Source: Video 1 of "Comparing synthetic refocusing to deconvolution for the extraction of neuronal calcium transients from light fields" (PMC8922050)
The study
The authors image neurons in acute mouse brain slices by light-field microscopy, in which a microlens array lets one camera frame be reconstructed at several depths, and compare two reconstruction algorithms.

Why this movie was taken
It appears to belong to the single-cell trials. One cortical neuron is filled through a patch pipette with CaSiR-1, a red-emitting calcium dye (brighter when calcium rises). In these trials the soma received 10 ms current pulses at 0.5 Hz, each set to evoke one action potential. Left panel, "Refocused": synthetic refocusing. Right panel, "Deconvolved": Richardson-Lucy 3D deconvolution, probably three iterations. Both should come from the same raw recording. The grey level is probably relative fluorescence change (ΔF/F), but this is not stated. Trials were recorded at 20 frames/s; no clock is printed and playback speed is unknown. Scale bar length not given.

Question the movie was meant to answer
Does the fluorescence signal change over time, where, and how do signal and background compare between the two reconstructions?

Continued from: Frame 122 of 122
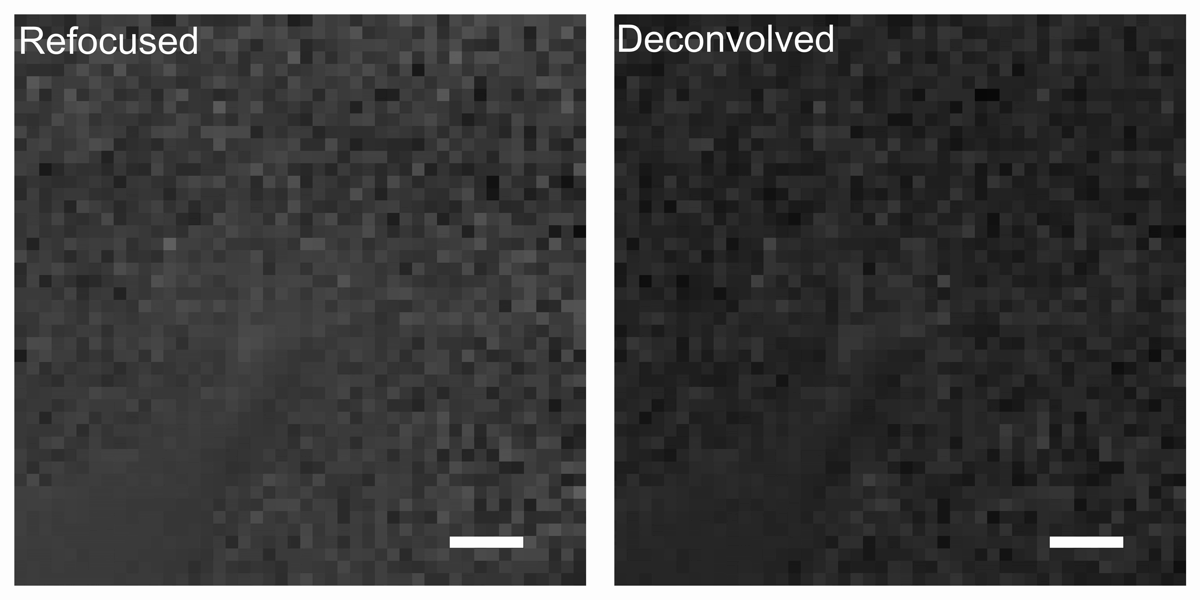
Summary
The system is probably one cortical neuron, filled through a pipette with CaSiR-1. A companion depth series of the same cell identifies the smooth zone as the dye-filled pipette, with the soma at its tip. A somatic spike that back-propagates into the dendrites opens calcium channels; calcium enters and binds the dye and native buffers, then pumps, exchangers and stores restore the baseline.

The neuron rested through frame 17, then responded five times, with onsets at frames 18, 38, 58, 78 and 98. Each time, several dendrites around the pipette tip brightened within one frame, with no travelling front. They kept about 80% of peak in the second frame, 45% in the third and 29% in the fourth, then decayed with a time constant near 2.5 frames. The soma rose too, to about a quarter of the dendritic change in the refocused view, peaked a frame later and decayed over 9–12 frames. If pulses came at 0.5 Hz, each movie frame is about 100 ms, giving roughly 0.25 s for dendrites and 1 s for the soma; no clock confirms this. Dendrites returned to rest between responses, but the soma did not quite. No sixth response appeared at the expected time, and the neuron was quiet at frame 122. Regular spacing favours driven spikes, but no voltage trace confirms them.

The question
The movie answers it in large part. Fluorescence clearly changes over time: frames 1 and 17 show rest, frames 18–21, 38–41, 58–61, 78–81 and 98–101 the five responses, and frames 91 and 122 recovery. The changes lie in the left-hand branches, the fork and the right-hand dendrites, with a weaker, slower change in the soma and none in the pipette.

Both reconstructions show the same timing and main branches. At the peaks, the gaps beside the branches carry about 37% of the branch signal after refocusing and 27% after deconvolution, so deconvolution confines signal better. Single-pixel signal-to-noise on the branches is similar, about 13 refocused and 12 deconvolved. These ratios assume a linear display; absolute amplitudes cannot be compared because the display scales are unknown.

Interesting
1. The soma responded weakly and slowly. In the first two responses, before the pipette shifted, the late signal was strongest over the soma and fell away from it. A low surface-to-volume ratio would slow its clearance; its large volume, plus constant pipette light, would shrink its ΔF/F. In cultured hippocampal neurons too, calcium signals develop faster in dendrites and more slowly in the soma [PMC9795003]. From about frame 66 a small displacement added a lasting pale patch on the soma's edge and a dark pipette margin. Confidence: moderate to high for a slow somatic signal, moderate for its cause. Test: register the images, withdraw the pipette after filling and image the soma confocally.

2. Clearance differed slightly along the dendrites: thin outer right-hand ends fell fastest, and a bright spot on the upper branch of the right-hand cluster kept about 40% of its peak in the fourth frame, averaged over five responses, against 29% for the tree. In neocortical dendrites, surface-to-volume ratio and native buffering set such rates [PMC2034355]; other bright points came close, so noise may contribute. Confidence: low to moderate. Test: average many trials, then compare with two-photon line scans and anatomy.

3. The five dendritic responses matched within a few per cent at peak, with unchanged decay, so dendritic clearance keeps pace at this spike rate. The soma began responses two to five about a fifth to a quarter of its peak above rest, without building up further. Confidence: high for dendrites, moderate for soma. Test: raise the spike rate, vary dye concentration and block pumps or exchangers.

